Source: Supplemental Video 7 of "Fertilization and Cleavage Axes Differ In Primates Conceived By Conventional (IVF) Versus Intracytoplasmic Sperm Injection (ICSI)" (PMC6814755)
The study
The authors film living macaque and baboon eggs fertilized by conventional IVF or by ICSI (one sperm injected into the egg with a needle), and ask how the pronuclei, the polar bodies and the sperm entry or injection site relate to the first cleavage plane.

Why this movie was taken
It is one of the recordings of ICSI eggs whose injection site was marked. A single baboon egg is shown in one panel, in grey Hoffman modulation contrast (x20 optics), with no fluorescence channel. Printed labels: "MIP Fl Bead", a lectin-coated fluorescent bead placed on the egg membrane at the microinjection point; "Zona Fl Bead", a bead at the zona pellucida (the egg's coat); "Zona microinjection slit"; "2nd Pb", second polar body. Pink arrow (FPn): female pronucleus; blue arrow (MPn): male pronucleus. Recording starts 10 min after ICSI. The file has 14 frames; their spacing and the scale are not known here.

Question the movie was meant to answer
How do the pronuclei and the marked injection site behave over time, and where does the division furrow lie relative to them and to the polar body?

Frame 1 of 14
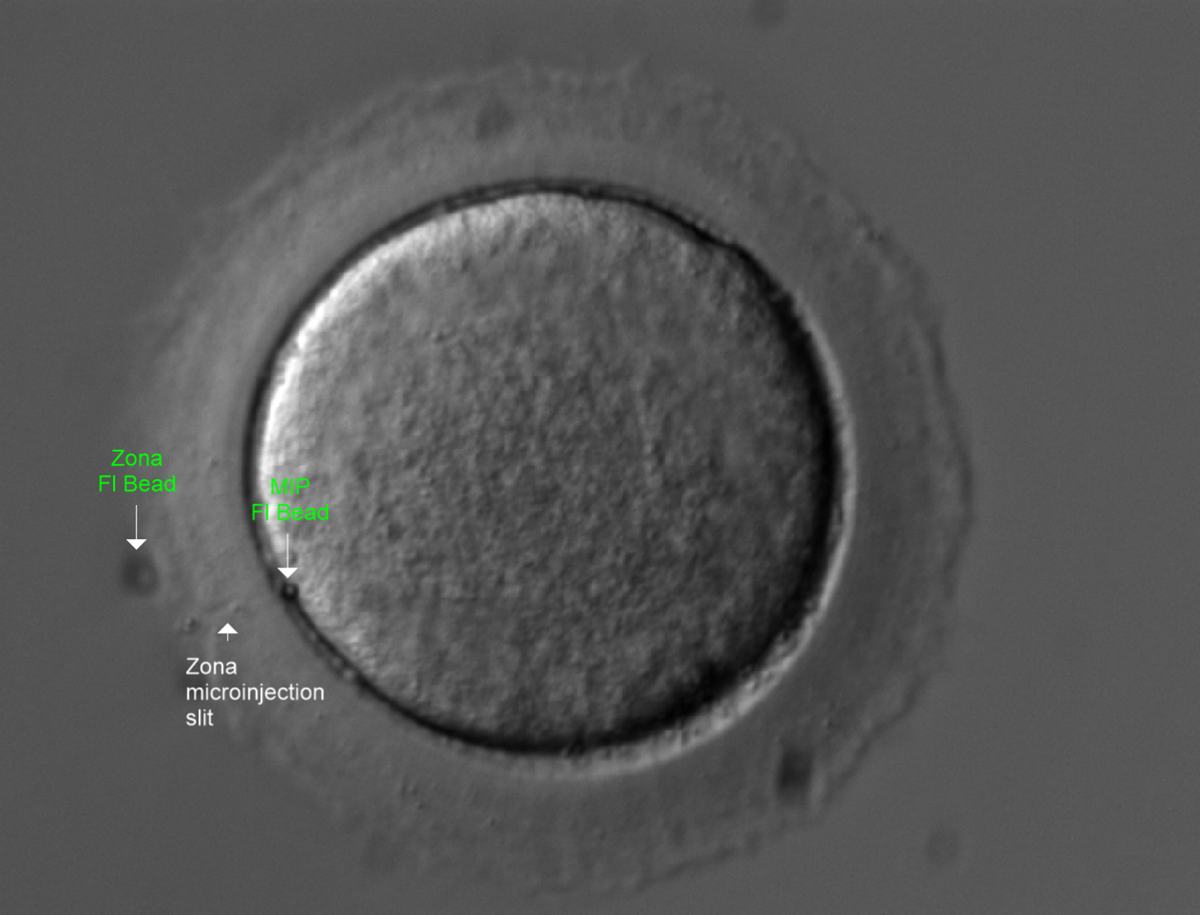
A baboon egg ten minutes after ICSI is a single large cell inside its glycoprotein coat, the zona pellucida. A mature primate egg normally waits in metaphase of meiosis II until the sperm factor PLCζ sets off calcium oscillations. The egg then expels half of its remaining chromatids in a second polar body, and maternal and sperm chromatin each become enclosed in a pronucleus. In primates the sperm also brings the centriole that organises a microtubule aster, which helps bring the pronuclei together before the first mitotic spindle forms and sets the cleavage furrow. ICSI bypasses sperm-egg membrane fusion, so the needle decides where the sperm enters. The membrane bead records that place on the cortex, and the zona bead and slit record it on the coat, so any shift between them would reveal rotation or cortical movement.

The egg is still at the very start of activation: its granular cytoplasm fills the cell evenly, with no pronucleus and no clear second polar body in this focal plane. Its outline is round and intact, so the plasma membrane has probably resealed after the needle. The membrane bead still sits close to the zona slit. A slight notch in the cortex, roughly opposite the bead, might mark the meiotic spindle site, but one frame cannot show that.

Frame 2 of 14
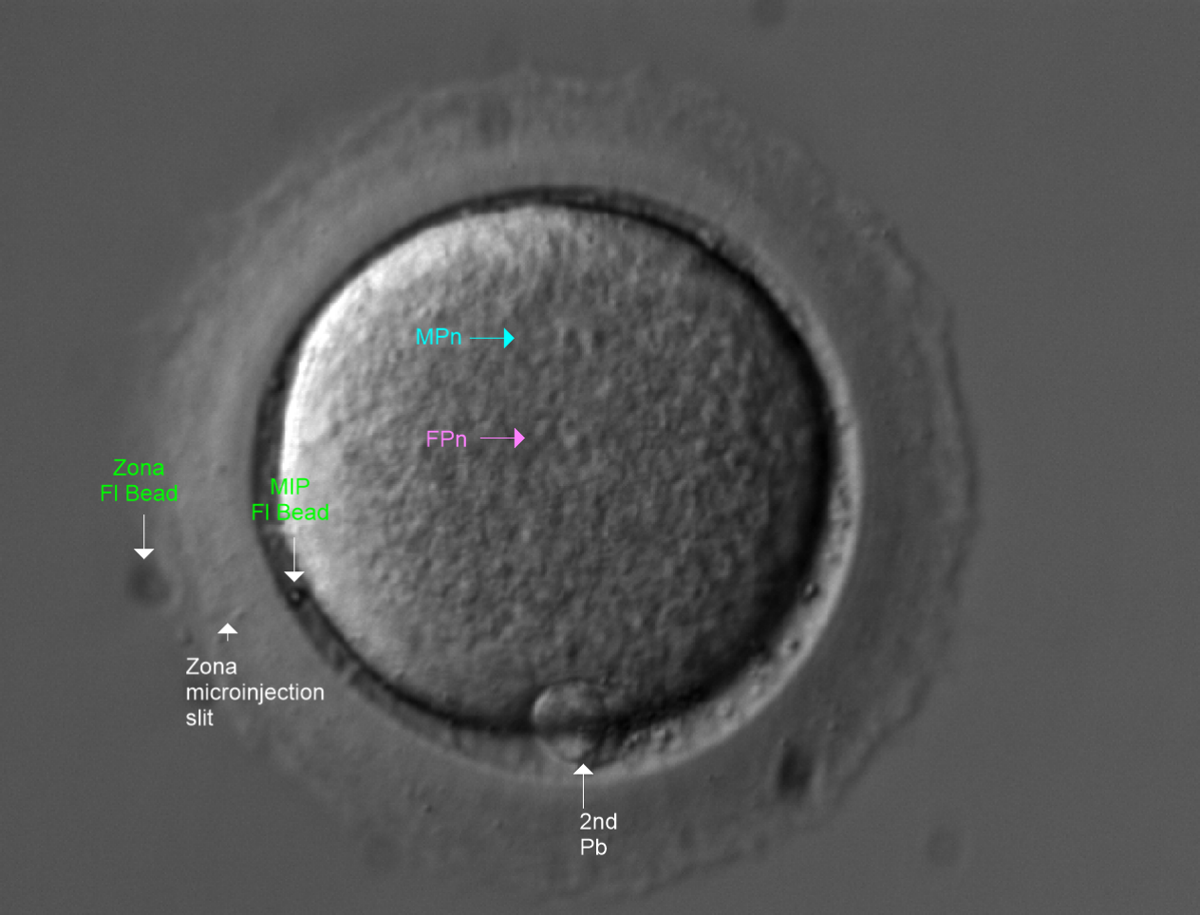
The egg has completed meiosis II: it has pushed out a second polar body, which now sits on the cortex less than a quarter turn from the injection bead. Sperm-triggered calcium signalling has therefore probably released the metaphase arrest. This weakens my earlier guess that the notch opposite the bead marked the meiotic spindle, since the polar body lies elsewhere and the bead has hardly moved relative to the zona slit, giving no sign of a large cortical rotation.

The egg has also drawn back slightly from its coat, widening the perivitelline space, as activated eggs often do after cortical granule release and cortical contraction.

The authors place the male and female pronuclei near each other, with the female one close to the egg centre and away from the polar body. Their outlines barely stand out from the granular cytoplasm, so they are probably small or out of focus. If the labels are right, maternal chromatin has already moved inward, perhaps along the sperm aster, which this contrast cannot show.

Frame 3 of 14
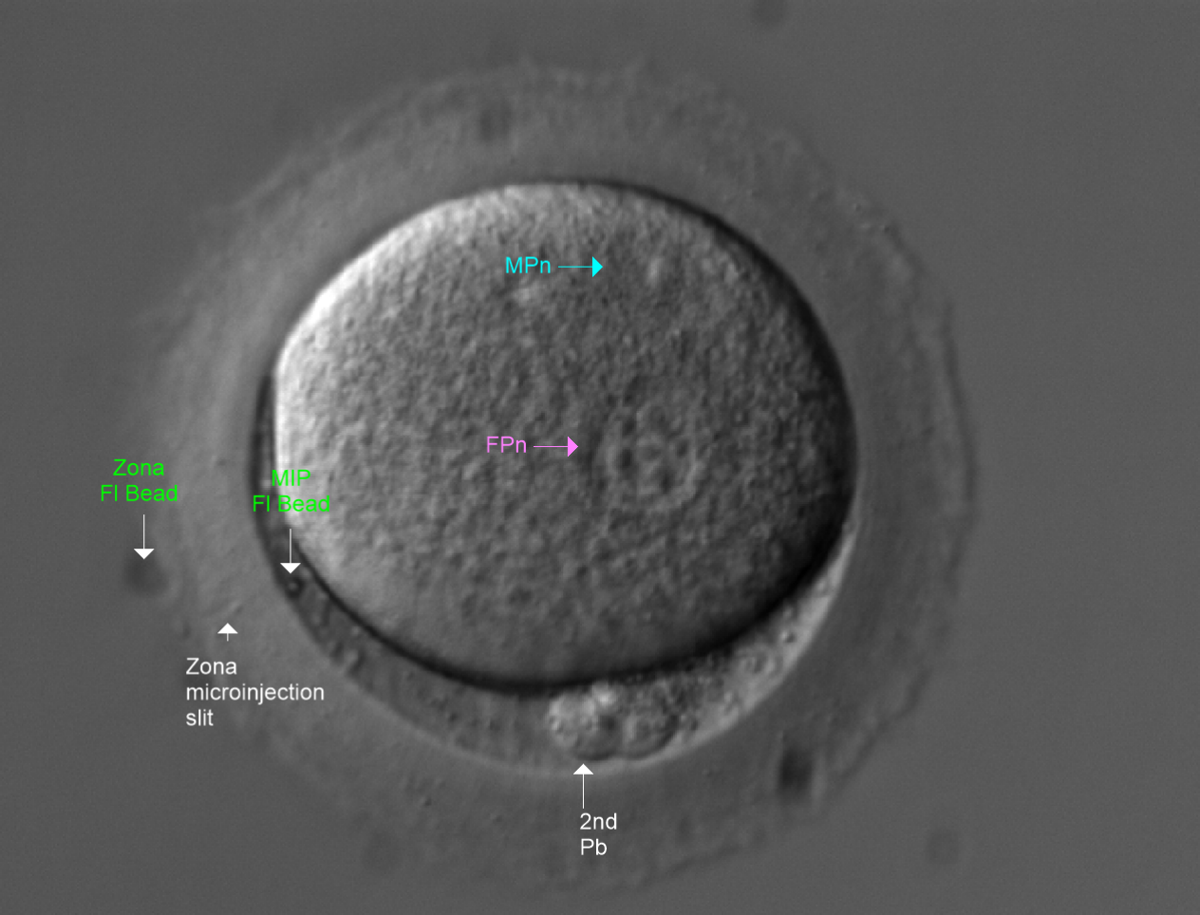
The egg now holds a recognisable female pronucleus: a large, round outline about a fifth of the egg's width, enclosing several small bodies, probably nucleolar precursors, stands out from the granular cytoplasm near the centre. Nuclear envelope assembly and import-driven swelling would produce this, though better focus may contribute. The labelled male pronucleus remains faint and lies nearer the cortex opposite the polar body, roughly 145 degrees around the egg from the injection bead, so it has not settled at the injection site.

The two pronuclear labels are now nearly twice as far apart as before, clearly more than one pronuclear diameter. The authors report that the female pronucleus had already migrated to the cortical male one and that the pair then briefly separated. This step fits that separation better than a delay in first meeting, although contact itself is not resolved here.

The egg has also flattened along the polar body axis and drawn away from its coat there, leaving the polar body and neighbouring granular fragments in a wider perivitelline space. Actomyosin contraction of the cortex is a likely cause.

The injection bead has stayed near the zona slit while the egg surface retreated from it. It now appears to lie in the gap, perhaps detached, so its steady position no longer argues strongly against cortical rotation.

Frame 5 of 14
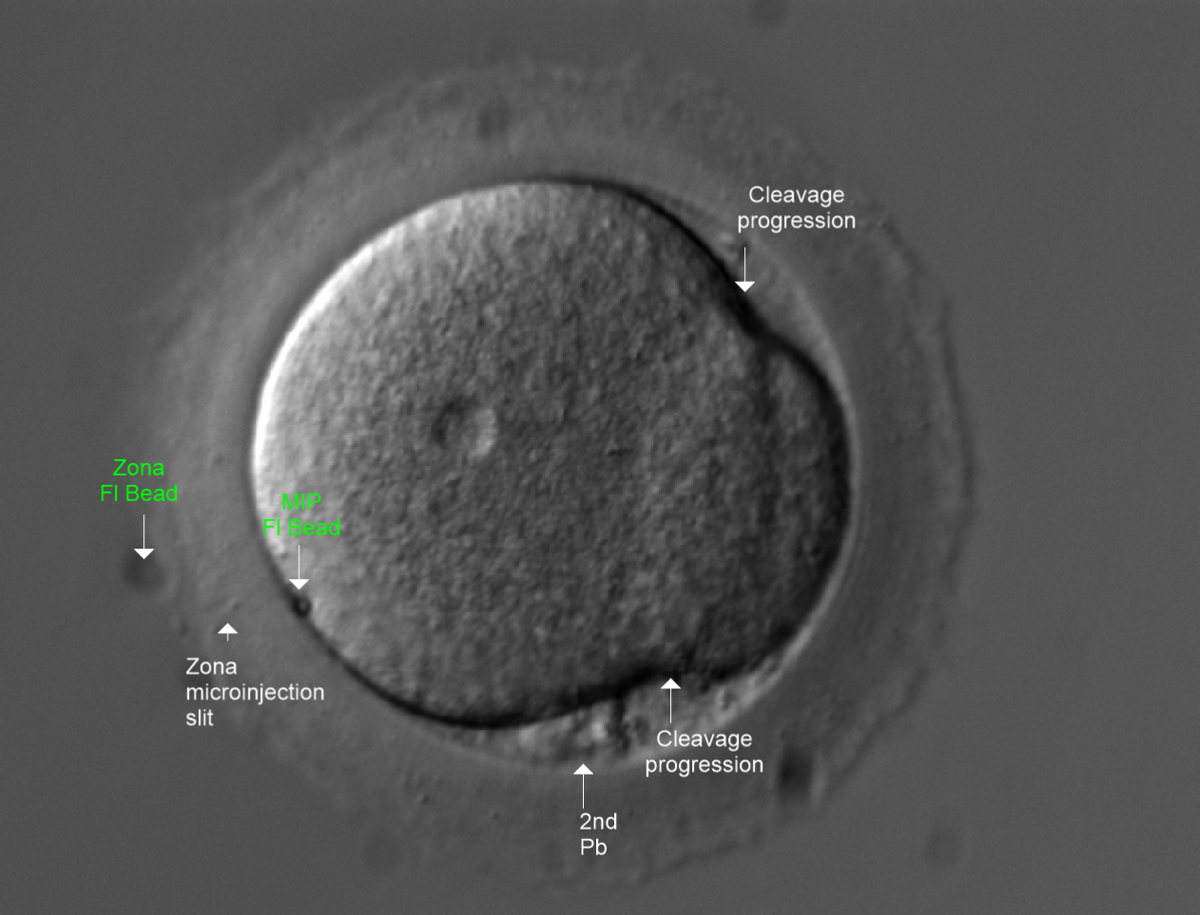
The egg has gone through mitosis and is now in cytokinesis: the pronuclei are no longer recognisable, and the cortex has first begun to indent, then deepened into a furrow from two sides. Envelope breakdown and spindle assembly fall between the frames. The authors report that the pronuclei met again, tumbled along the cortex and entered mitosis with the female one nearest the surface, and that the furrow began near its former site. In other animal cells, signals from the anaphase spindle activate RhoA at the equator, building the contractile actomyosin ring that probably drives this ingression.

One furrow end lies beside the polar body, about a quarter turn from the injection bead; the other lies on the side where the male pronucleus was last labelled, roughly opposite the bead. The plane is therefore close to meridional, as the authors call it, and misses the injection point. It sets off a smaller portion of cytoplasm, suggesting an off-centre spindle, unless the tilt of the plane exaggerates the inequality.

A smooth round body persists in the larger portion from furrow onset. Its shading is reversed relative to the egg and the polar body, as expected for a watery inclusion, so it is probably a vacuole, though an unresolved nucleus is possible. The bead again touches the membrane as the egg re-expands there, weakening my suggestion that it had detached.

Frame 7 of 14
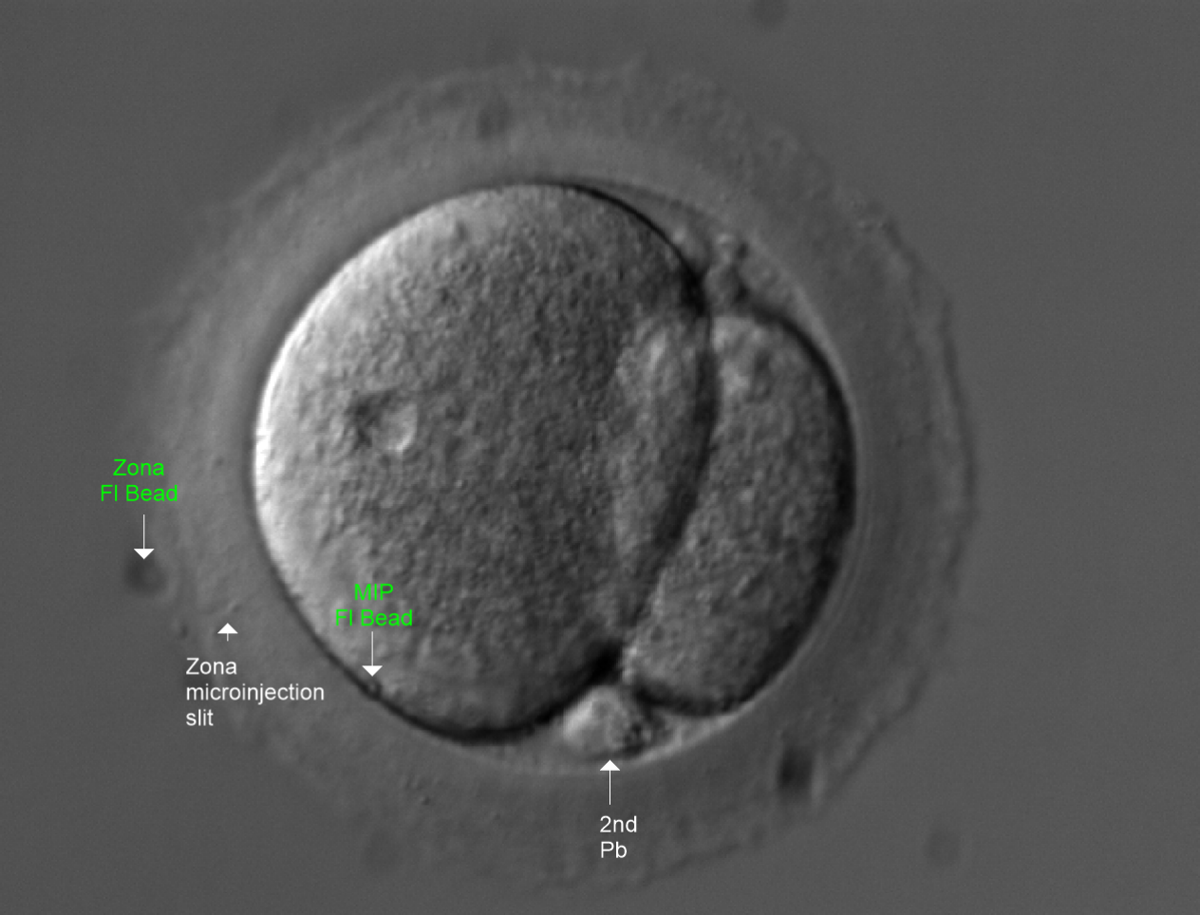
The egg has divided into two blastomeres: the furrow has crossed the whole cell, probably by actomyosin ring constriction, although final abscission cannot be seen. The partition is tilted, because the cells overlap in a lens-shaped zone. The smaller blastomere now looks broader than when the furrow first crossed, so the tilt probably exaggerated the inequality I attributed to an off-centre spindle.

The cleft now lies directly over the rounded second polar body, while the injection bead remains on the larger blastomere, so the plane still misses the injection site. The bead has moved along the membrane toward the cleft while the zona bead and slit stayed put, mostly after the furrow had crossed. Either the larger blastomere is turning within its coat or its cortex is flowing toward the furrow.

The round body in that blastomere has moved the opposite way, away from the cleft. Whole-cell rotation or internal return flow could explain this, as could movement of a daughter nucleus, since its identity remains unresolved.

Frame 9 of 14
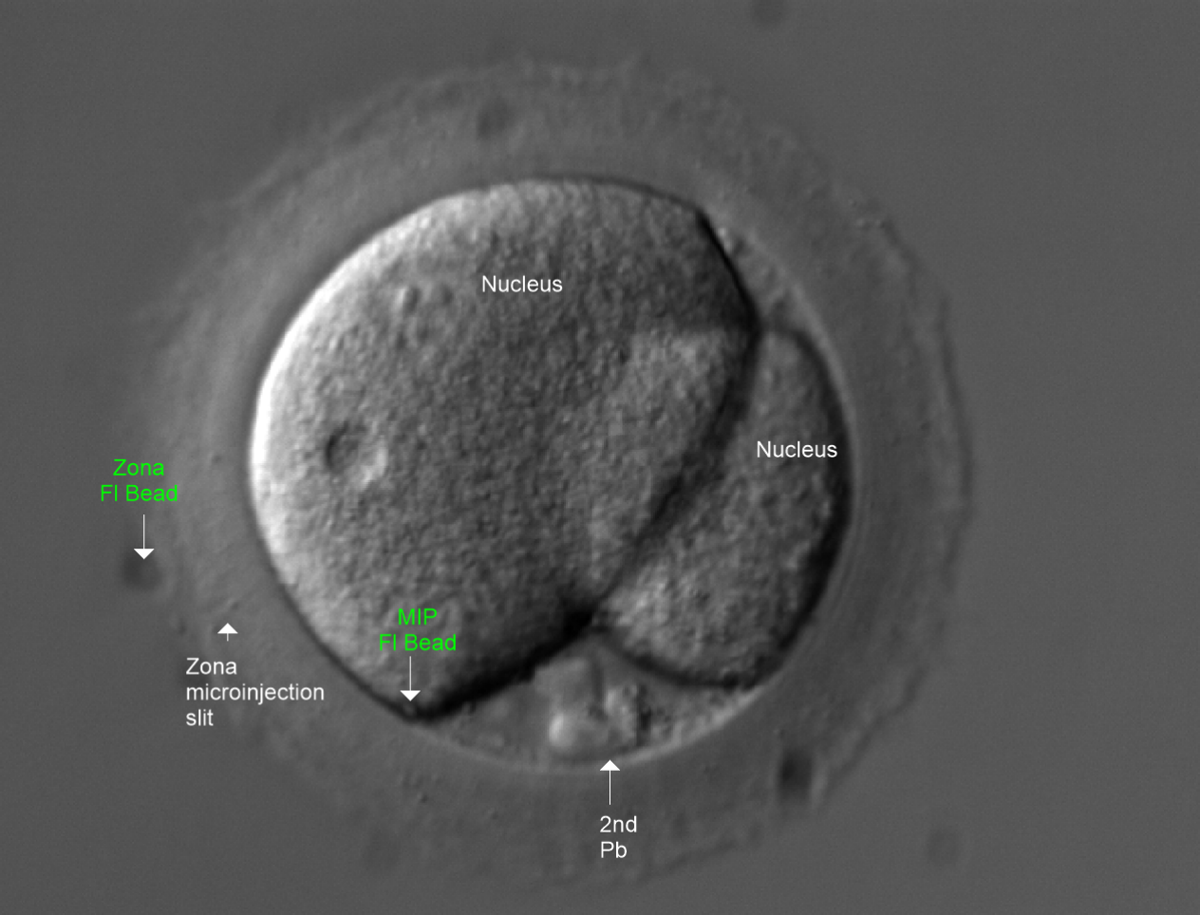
The two blastomeres are settling out of cytokinesis. The smaller one briefly deformed, with a ruffled contact surface and a rounded lobe at the end away from the polar body. It then smoothed again, probably because leftover cortical contractility relaxed and pressure-driven blebs retracted. The larger blastomere now has a corner at the injection bead and a flattened side from there to the cleft. This surface has drawn away from the polar body, whose material looks more broken up in the enlarged perivitelline space, so cortical tension seems unevenly distributed.

The authors now label a nucleus in each blastomere, implying that nuclear envelopes have reformed, though the outlines are hard to see. The round body lies apart from the labelled nucleus, which supports a vacuole.

The bead and round body have shifted in the same rotational sense around the larger blastomere, favouring its rotation over cortical flow alone. The cleft has tilted the opposite way, so the embryo is not turning as one rigid unit, and the bead remains off the division plane.

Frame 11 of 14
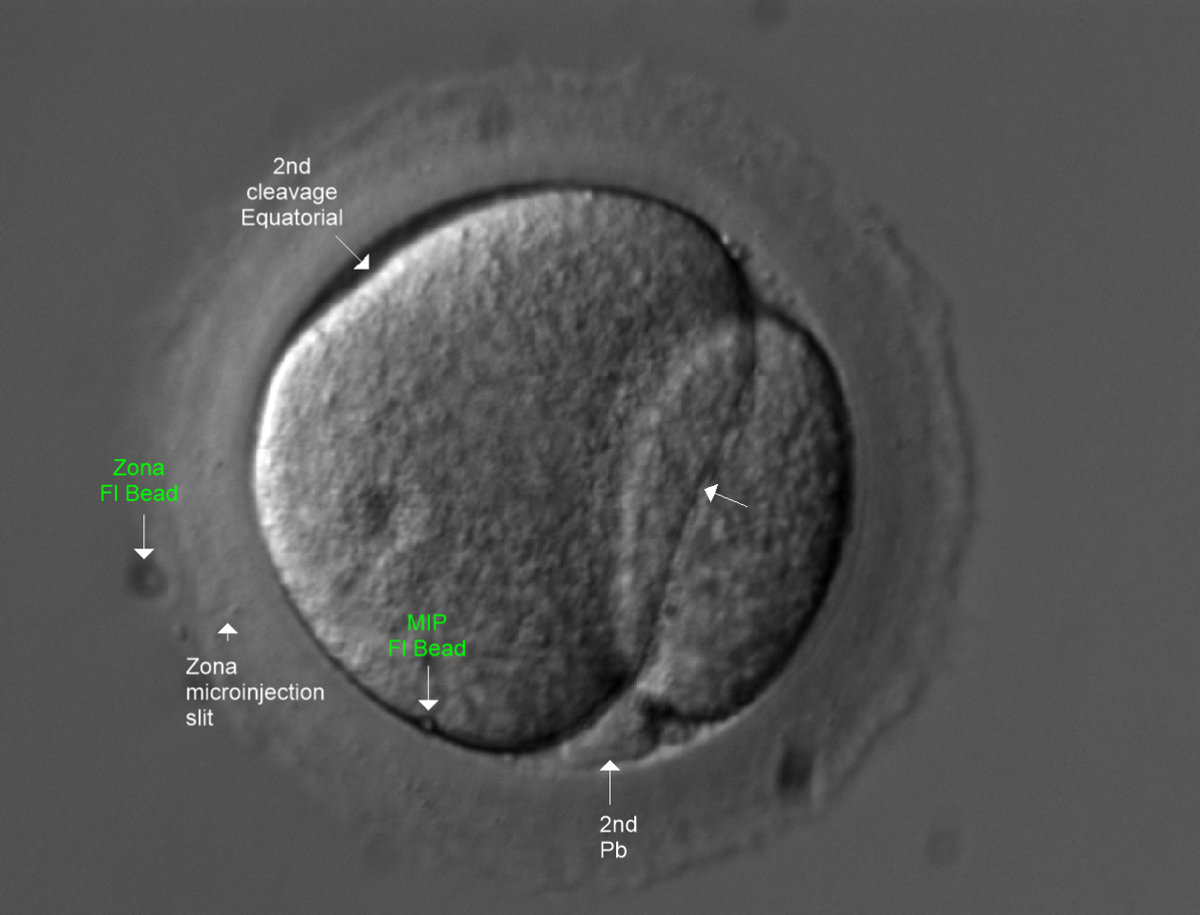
The larger blastomere has entered its second mitosis ahead of its sister and is starting to cleave. The authors marked nuclear envelope breakdown (NEBD) in it first, and its outer surface, away from the first cleft, has now flattened and pulled back from the zona at the place labelled as an equatorial second cleavage. The indentation is still shallow and one-sided, so a spindle-positioned actomyosin furrow is probably only beginning. The smaller blastomere shows no furrow, so the divisions look asynchronous, which is common in primate embryos.

The larger blastomere still had its corner at the injection bead and its flattened side when NEBD was marked. Only by furrow onset has it lost them and bulged back toward the polar body, squeezing it against the zona. Late mitotic rounding, or cytoplasm pushed away from the newly contracting side, could cause this.

The round body outlasted the marked breakdown, further supporting a vacuole, although its outline has now faded. It and the bead have shifted slightly further in their earlier rotational sense, and the first cleft now tilts the same way. The new indentation lies far from the bead.

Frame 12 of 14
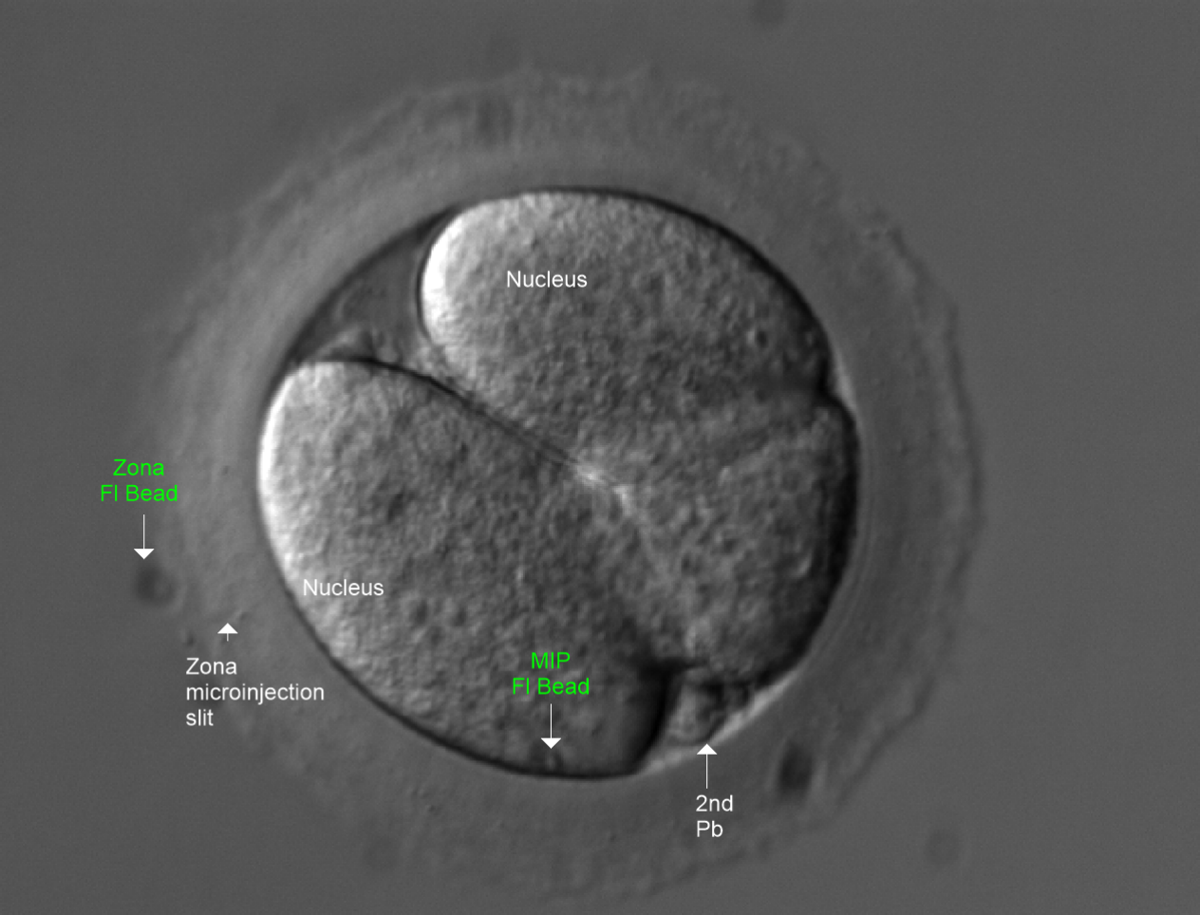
The larger blastomere has finished its equatorial second cleavage, so the embryo now has three cells while the smaller blastomere remains undivided. The shallow indentation has deepened into a cleft running from the outer surface to the first division boundary, confirming the furrow and the asynchrony suggested earlier. The authors label a nucleus in each daughter, implying that nuclear envelopes have reformed, but I cannot resolve their outlines, nor whether abscission is complete. Small, faint granular material in the new cleft may be cytoplasmic fragments.

The daughters have spread along the zona, bringing both outer ends of the first cleft closer together and narrowing the smaller blastomere's exposed surface. The polar body has shifted with one end, probably pushed by the daughter that inherits the injection bead.

The bead has moved toward the polar body while the faint round body nearby has hardly moved. This step therefore looks more like cell reshaping or cortical movement than whole-cell rotation. The new furrow also misses the bead.

